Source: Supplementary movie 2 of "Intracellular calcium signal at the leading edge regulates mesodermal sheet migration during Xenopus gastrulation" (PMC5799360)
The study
The authors image intracellular calcium in the leading edge mesoderm (LEM) of Xenopus laevis gastrulae, and use drugs to test what calcium does in this tissue.

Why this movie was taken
It is part of the basic description, at tissue level, in an untreated "cap-less" embryo: the ectoderm of the animal cap was removed at stage 12–12.5, leaving an open field, and the embryo was placed animal side down on fibronectin-coated glass and viewed from below. mRNAs were injected into the two dorsal blastomeres at the 4-cell stage, so not all cells need be labelled. Left: membrane-targeted RFP (cell outlines, grey). Right: YFP/CFP ratio of the FRET calcium sensor YC-Nano3GS in pseudocolour (no colour bar; warmer presumably means higher calcium). Ratios in areas without labelled cells may be just noise. Spinning-disk confocal, 10x objective, no scale bar. The printed clock runs from -60' to 60', read as minutes; what zero marks is not stated.

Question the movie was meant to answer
Where and when does calcium change in the mesoderm, and how does the tissue move meanwhile?

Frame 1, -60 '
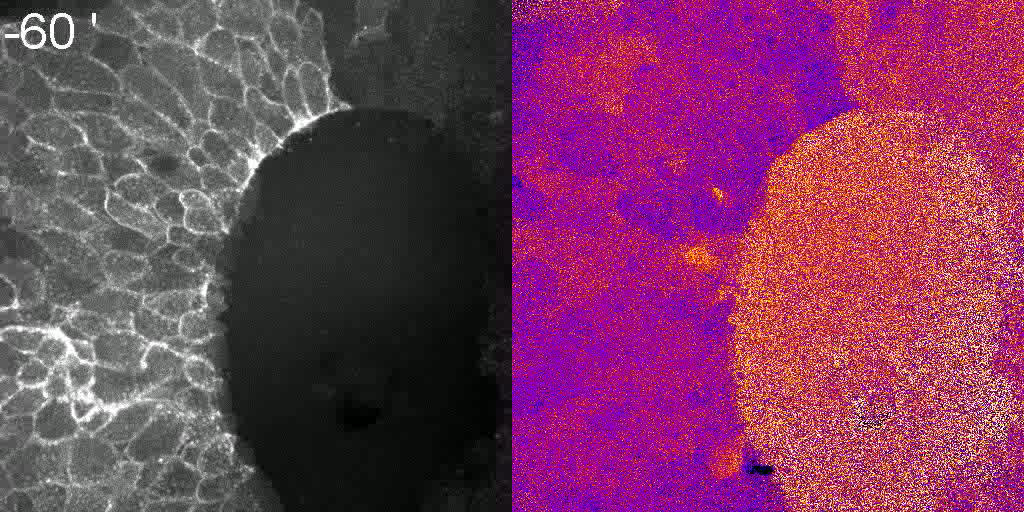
The leading edge mesoderm is a cohesive sheet that, in the intact gastrula, crawls over the fibronectin-coated inner face of the blastocoel roof toward the animal pole, where its margins converge to complete the mesodermal mantle. Other work shows that its cells pull on fibronectin through integrins while cadherin contacts hold them together and help orient their protrusions (PMC11360141). Here coated glass replaces the removed roof, and YC-Nano3GS asks whether calcium rises accompany this collective movement, and in which cells.

At this point the mesoderm surrounds a large open gap. Membrane-RFP outlines closely packed cells on one side, probably mostly dorsal descendants of the injected blastomeres; the dim tissue across the gap is probably unlabelled mesoderm. Cells along one stretch of the margin are narrow and point toward the gap, while others are rounder, so tension or crawling may differ along the edge. Brighter membrane there could mean crowded or overlapping cells. A small, still darker patch inside the gap could be debris or a flaw in the coated glass, which arriving cells would have to cross.

Calcium appears low across most of the sheet, with a few cell-sized or smaller high-ratio patches at or just behind the margin. Whether these are brief transients or lasting differences needs later frames. The high ratio inside the gap is noise, since no labelled cells lie there.

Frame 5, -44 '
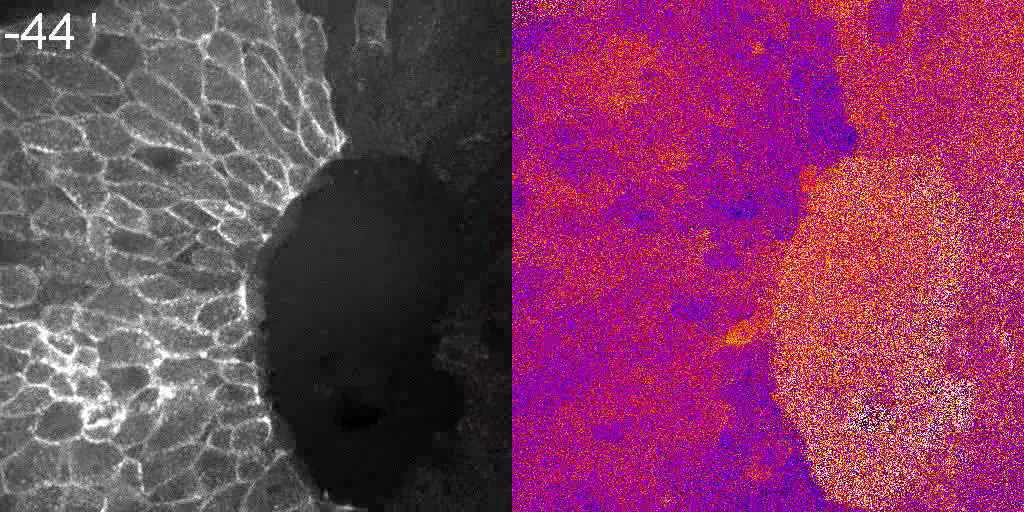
The mesoderm is closing the gap from all visible sides, as its margins would when converging on the animal pole. The labelled sheet has advanced by about a cell width in 16 minutes. Many cells near its margin have lengthened toward the gap while largely keeping their neighbours, so they move as a connected sheet, probably with front cells crawling on fibronectin and followers pulled along through cadherin contacts. Contraction along the margin could also contribute.

The earlier question is partly answered: most calcium rises at the margin are transient. High-ratio patches, each about one cell or a few cells, appear and vanish at different sites within the front one or two rows; several are present at once early on, but only one is clear now. Some sites stay high for two successive time points, but 4-minute sampling cannot give true durations. The margin advances broadly while few cells are high, so movement does not require every front cell to be high at once. A broad, faint raised area farther back barely changes, so it may reflect a baseline or imaging difference.

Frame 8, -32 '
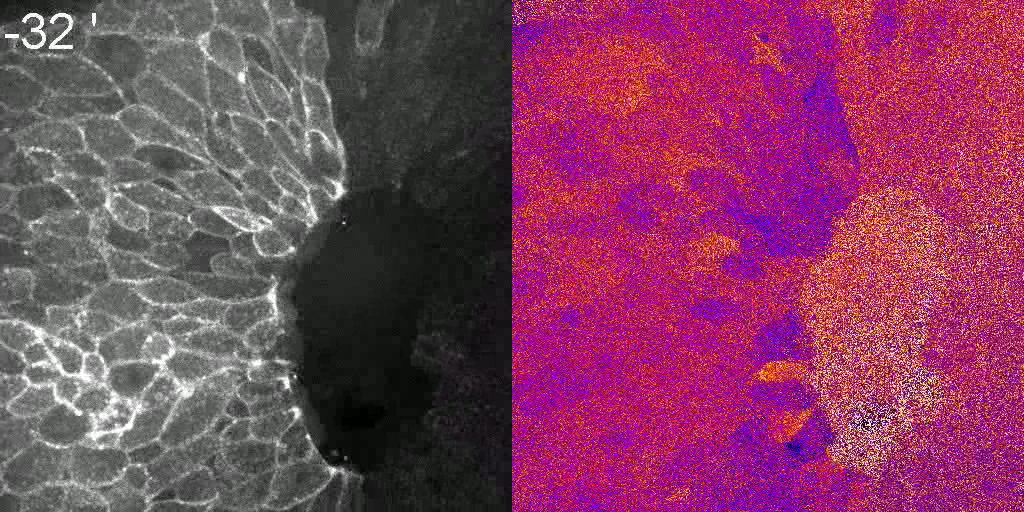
The mantle keeps closing: the gap has lost about a third of its width in 12 minutes, and the unlabelled margins across from the labelled sheet advance too. The labelled front gains roughly another cell width. A faint flange lies ahead of its bright outlines, possibly thin lamellae on fibronectin or unlabelled cells.

Calcium rises remain scattered and mostly asynchronous. The single high front cell of -44 falls back by -40, when no clear rise remains at the margin, yet closure continues. At -36 a rise appears near the upper bend of the margin with fainter ones lower along the front; by -32 these have faded and two other front cells, close to the fainter sites, are high. Activity may therefore pass between nearby cells, although 4-minute sampling cannot follow it. The pause at -40 weakens the idea that calcium steadily powers crawling; brief bouts of contraction or protrusion are still possible.

A few rows back, neighbours part and a dark opening widens, suggesting front cells stretch the sheet faster than followers keep up, though a dim cell could lie there. The high ratio overlapping this opening may therefore be noise, not calcium.

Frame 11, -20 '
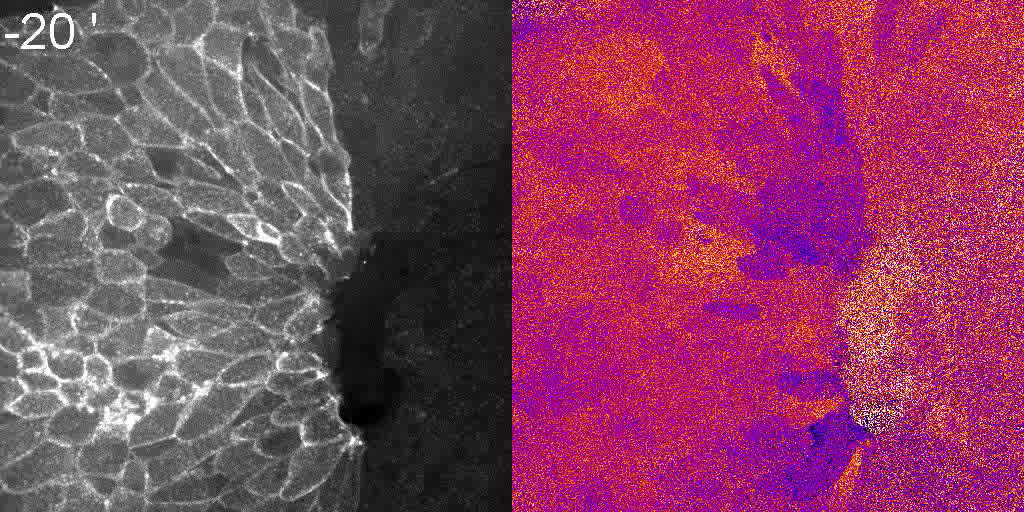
The mesodermal margins are meeting, and the gap narrows to half its width or less in 12 minutes. Labelled front cells advance roughly another cell length while the unlabelled margin approaches from across, and the two edges come together at the upper end, so the gap also shortens. Labelled cells behind the middle of the front become spindle-shaped along the direction of travel, consistent with front cells crawling and pulling connected followers, though crowding from the sides could contribute.

Calcium rises stay brief and local, but they shift between neighbours. At -28 the upper of the two high cells has largely fallen, while the front cell beside it is now high; a narrow rise appears just below it, and the lower cell of -32 is still high. All fall by -24 while closure continues. By -20 a rise returns at the lower front, probably in the same lower cell, with another in an elongated cell just below. Rises in adjacent cells minutes apart could reflect signals passing between them or a shared mechanical trigger, but could be coincidence.

The dark opening behind the front has widened, yet it is brighter than the true gap and faintly subdivided, so it probably holds stretched, poorly labelled cells rather than a tear; its raised ratio remains unreliable.

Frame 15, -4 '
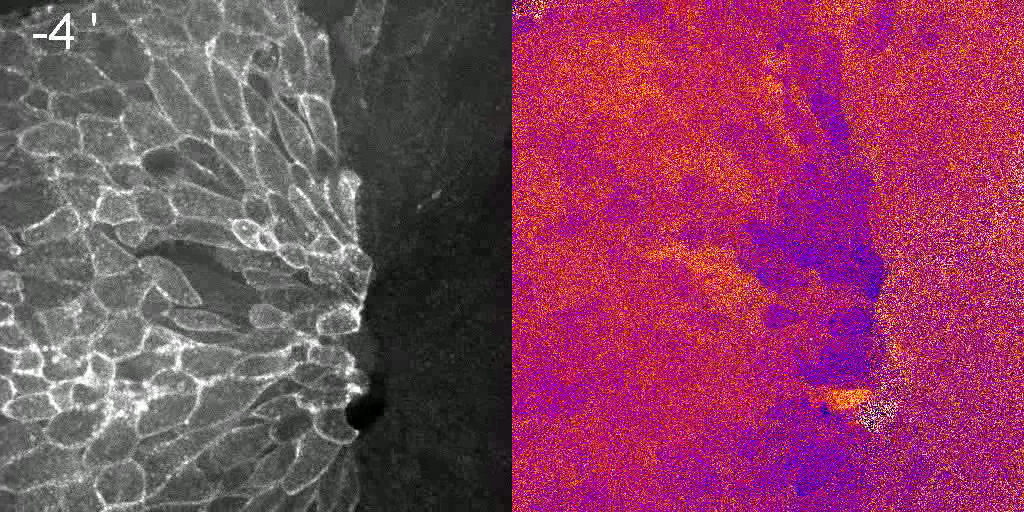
The mesodermal margins have nearly finished converging: the gap shrinks to a small hole at its lower end. The hole lies over the dark patch that has kept its place in the gap since -60 while the margins moved past it. Debris or a poorly coated spot on the glass is therefore probably holding the margins back there, and cells bordering it curve around it. The labelled front advances up to about a cell width where it still faced open substrate, yet barely moves higher up, where it already abutted unlabelled mesoderm. Contact probably limits further advance, through new adhesion or simple obstruction.

Calcium activity continues as brief, scattered rises. Both lower rises are gone by -16, when one cell just behind the upper-middle front is high; that falls by -12. At -8 a narrow patch rises at the margin bordering the remaining hole and is still high, more compactly, at -4. It could accompany protrusion or contraction during final closure, but one site cannot show that.

Behind the front, the dim opening lengthens toward the gap and narrows, while a follower cell tapers and partly separates from neighbours ahead. Stretching therefore seems to be loosening some contacts, so local separation is more plausible than I suggested, though poorly labelled cells could still fill the space.

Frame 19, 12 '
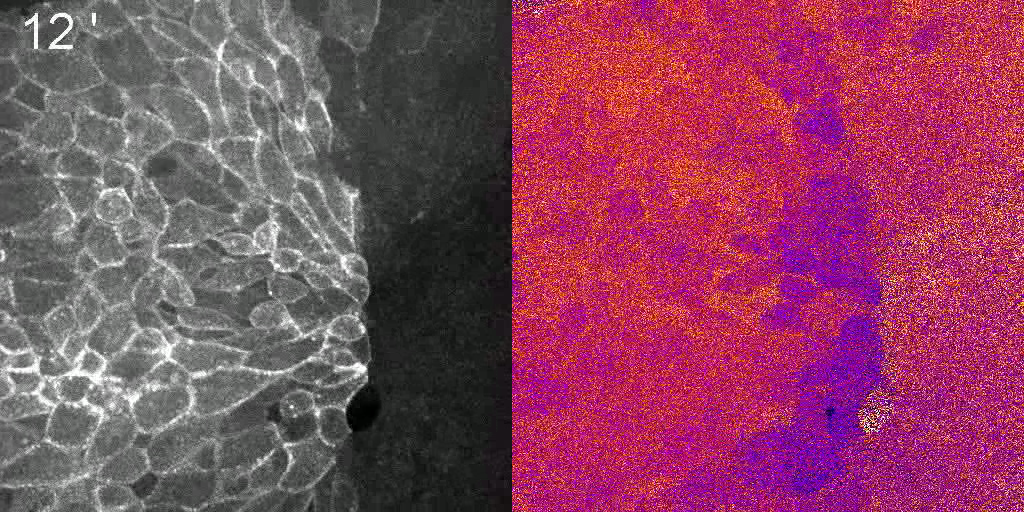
The mesoderm switches from travelling to settling. The labelled front is nearly stationary against the mesoderm it has met, and the small hole changes little over 16 minutes, so closure has stalled there. Contact has probably removed free substrate along most of the front. The hole stays over the fixed dark patch, so a local obstacle or poorly adhesive glass probably explains it better than tissue-wide loss of traction. Labelled cells do cover the near side of the patch, so it is not completely impassable.

Followers now draw together. The dim opening is bridged first at its rear end, then narrows as neighbours spread or slide alongside it. Continued forward movement of followers or relaxing tension could do this. The separation was therefore reversible, and its raised ratio shrinks with it, again suggesting noise. Several spindle-shaped cells beside the hole become rounder; one cell farther back rounds up by 12, possibly entering mitosis.

Calcium activity also quiets: the patch at the hole is gone by 0, when a neighbouring cell just above is high; that falls by 4, and no clear rise follows. Fewer rises coincide with halted advance, but cause and effect remain unresolved.

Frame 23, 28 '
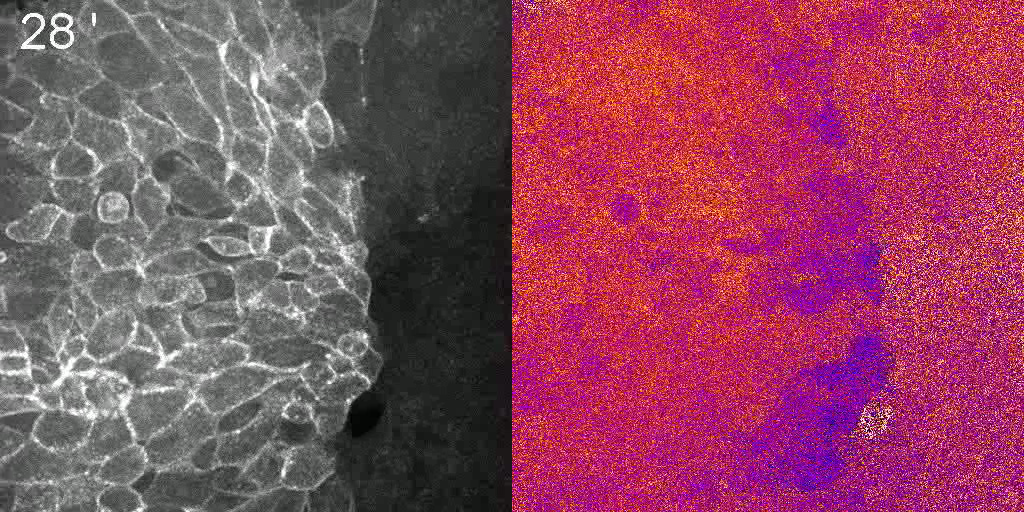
The mesoderm now remodels internally rather than advancing. Most of the labelled front stays put, with only a small bulge pushing forward just above the hole, which remains open. Behind it, a rounded cell beside the former opening flattens by 16 and merges into the row, and its neighbours broaden into a nearly continuous layer by 28. Cells probably exchange neighbours and respread as tension eases, although crowding from behind could do the same. Small slits still open between some followers, so contacts are not uniformly tight.

The rounded follower farther back stays round, showing a bright internal bar at 20 and 24 that is diffuse by 28. This strengthens the case for mitosis: the bar could be spindle-associated membrane, since membrane-RFP does not mark chromosomes, but no division is visible yet.

No clear calcium rise occurs at any time point, extending the quiet since 4. The raised strip between low-ratio front areas persists over dim cells, so it is probably noise. Modest rearrangement therefore proceeds without detectable rises at 4-minute sampling.

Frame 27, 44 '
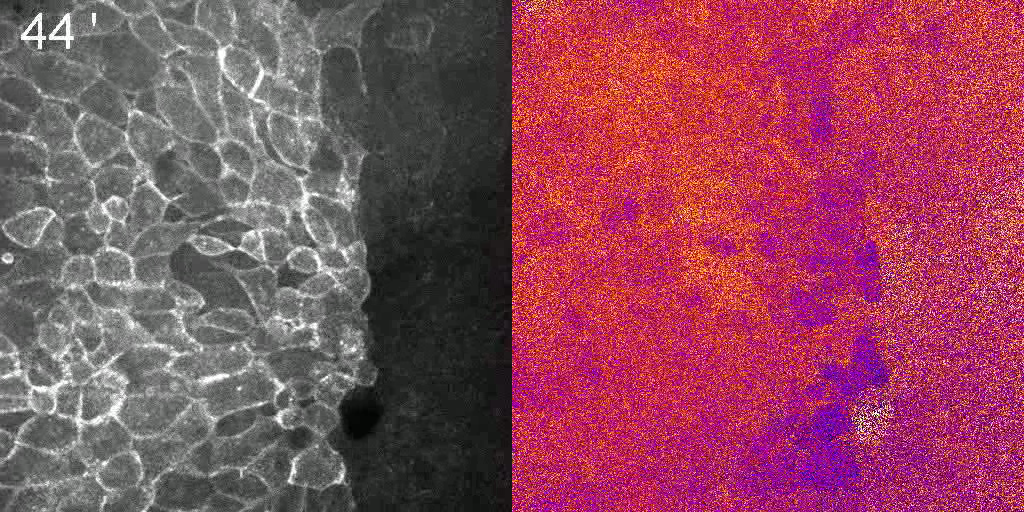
The settled mesoderm keeps remodelling behind its front. Along most of its length the front holds still, but beside the hole labelled cells draw back by perhaps half a cell width, including the small bulge seen at 28, and the hole widens by about a quarter. Grip on the obstructed spot there was probably weak. Slits around one spindle-shaped follower enlarge from 36, and by 44 the lower one merges with a neighbouring dim area into a broad space bordered by a thin, curved membrane. Neighbours may be losing contact under residual tension, or a poorly labelled cell may be spreading between them; the space is brighter than the true hole, favouring some cell cover. The near-continuous layer I described at 28 was therefore temporary. Farther forward, dim, faintly outlined cells fill a notch at the upper margin.

The rounded follower becomes two adjoining lobes by 36, and both persist to 44. This fits division, although their unequal brightness leaves overlap or fragmentation possible.

No clear calcium rise appears, extending the quiet to 40 minutes, so these rearrangements need no rise detectable at this sampling. Brightly labelled followers read low, as the rounded cell did at 28, so some steady ratio differences may reflect label strength rather than calcium.

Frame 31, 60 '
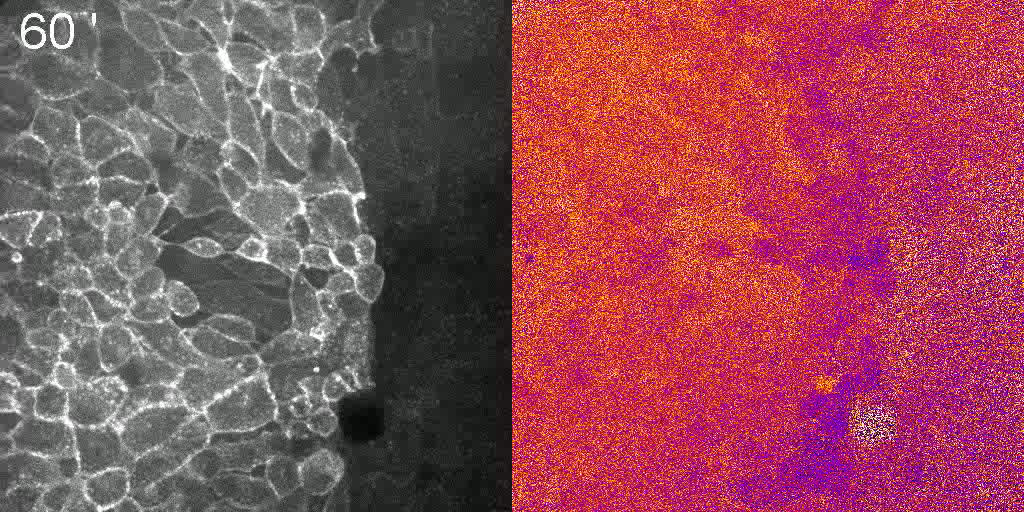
The mesoderm is losing cohesion behind its front. The space in the follower region becomes nearly twice as long and almost three times as large: the cell on its forward side draws in its rear edge, while cells behind it pull back slightly and become rounder. One spindle-shaped follower is left strung across, joined by thin tethers to cells behind and ahead, so residual tension is probably pulling on its remaining adhesions. Fine streaks appear across the space by 56 and are clearer at 60. They may be retraction fibres or thin lamellae, which makes partial detachment likelier than I suggested at 44; deeper tissue or a thin, dim cell could still explain why it is brighter than the true hole.

The middle of the front bulges forward by about a third of a cell width, but the hole stays open.

Calcium rises return after about 50 minutes of quiet: a cell just behind the outermost front cell is high at 56 and low by 60, when a small patch rises among rounded cells beside the hole. Renewed traction or mechanical stress could trigger these, but the space began enlarging earlier, without a detectable rise.

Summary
The leading edge mesoderm is a cohesive sheet. In other work, its cells pull on fibronectin through integrins while cadherin contacts hold them together (PMC11360141). Here it surrounds a wide gap at -60, and labelled and unlabelled margins converge from all visible sides, as they would at the animal pole. Front cells advance and followers elongate behind them, still largely connected, through about -20. By -4 the margins have met along most of the front. The small hole left open lies over a dark patch that was already fixed in the gap at -60, so debris or poorly coated glass probably blocks closure there. From 0 the labelled front is nearly stationary, probably because it has met other mesoderm; beside the hole it later draws back slightly. Cells behind it round up, spread and change neighbours, and one that rounds at 12 is two lobes by 36, probably a division. A separation between followers, seen from -36, is bridged by 12, but a new one enlarges from 36 and is crossed by thin tethers at 60, suggesting residual tension. Brief calcium rises occur near the margin until 0. No clear rise is seen from 4 to 52, and isolated rises return at 56 and 60.

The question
The movie answers it partly. Calcium rises occur mostly in single cells or small groups within the front few rows, at changing sites (-60, -32, -4), usually for one or two time points. They sometimes shift to an adjacent cell between frames (-32 to -28). The sheet meanwhile moves collectively into the gap (-60 to -4), including at -40 and -24, when no clear rise is visible at the margin. Clear rises are present at about 13 of the 16 time points up to 0 and at none of the next 13. Active closure and frequent rises therefore coincide, but the movie cannot show whether calcium drives movement. Sampling every 4 minutes is too slow: in the study's 30-second movie of another cap-less embryo, a rise starts at the margin, fills adjacent leader cells within about a minute and fades within about three. The unlabelled mesoderm cannot be read.

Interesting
Rises become rare once the margins meet. Free edge, traction or stretch may trigger them, or activity may decline with age. In the study's dorsal marginal zone explant, whose edge stays free and keeps advancing, rises continue for 88 minutes, which favours a link to the edge or to movement. That is a different preparation, and there is one embryo here. One could reopen a gap after closure, or hold one open, and image every few seconds.

The strip near the margin comes to read lower than the area behind it. The difference is almost absent at -60 and clear by -24, before the margins have fully met; from about 36 the strip also drifts upward. The explant shows a similar difference. Followers could have higher resting calcium, but bleaching, label strength or background could cause this in both, so confidence is low. A calcium-insensitive version of the sensor and background-corrected ratios would test it.

Followers separate, are bridged, then separate again; the second separation begins without detectable rises. Cell contacts may loosen and re-form under tension, although dim cells could fill the spaces; confidence is moderate. Uniform membrane labelling with cadherin imaging, plus laser cuts of the tethers, would test this.

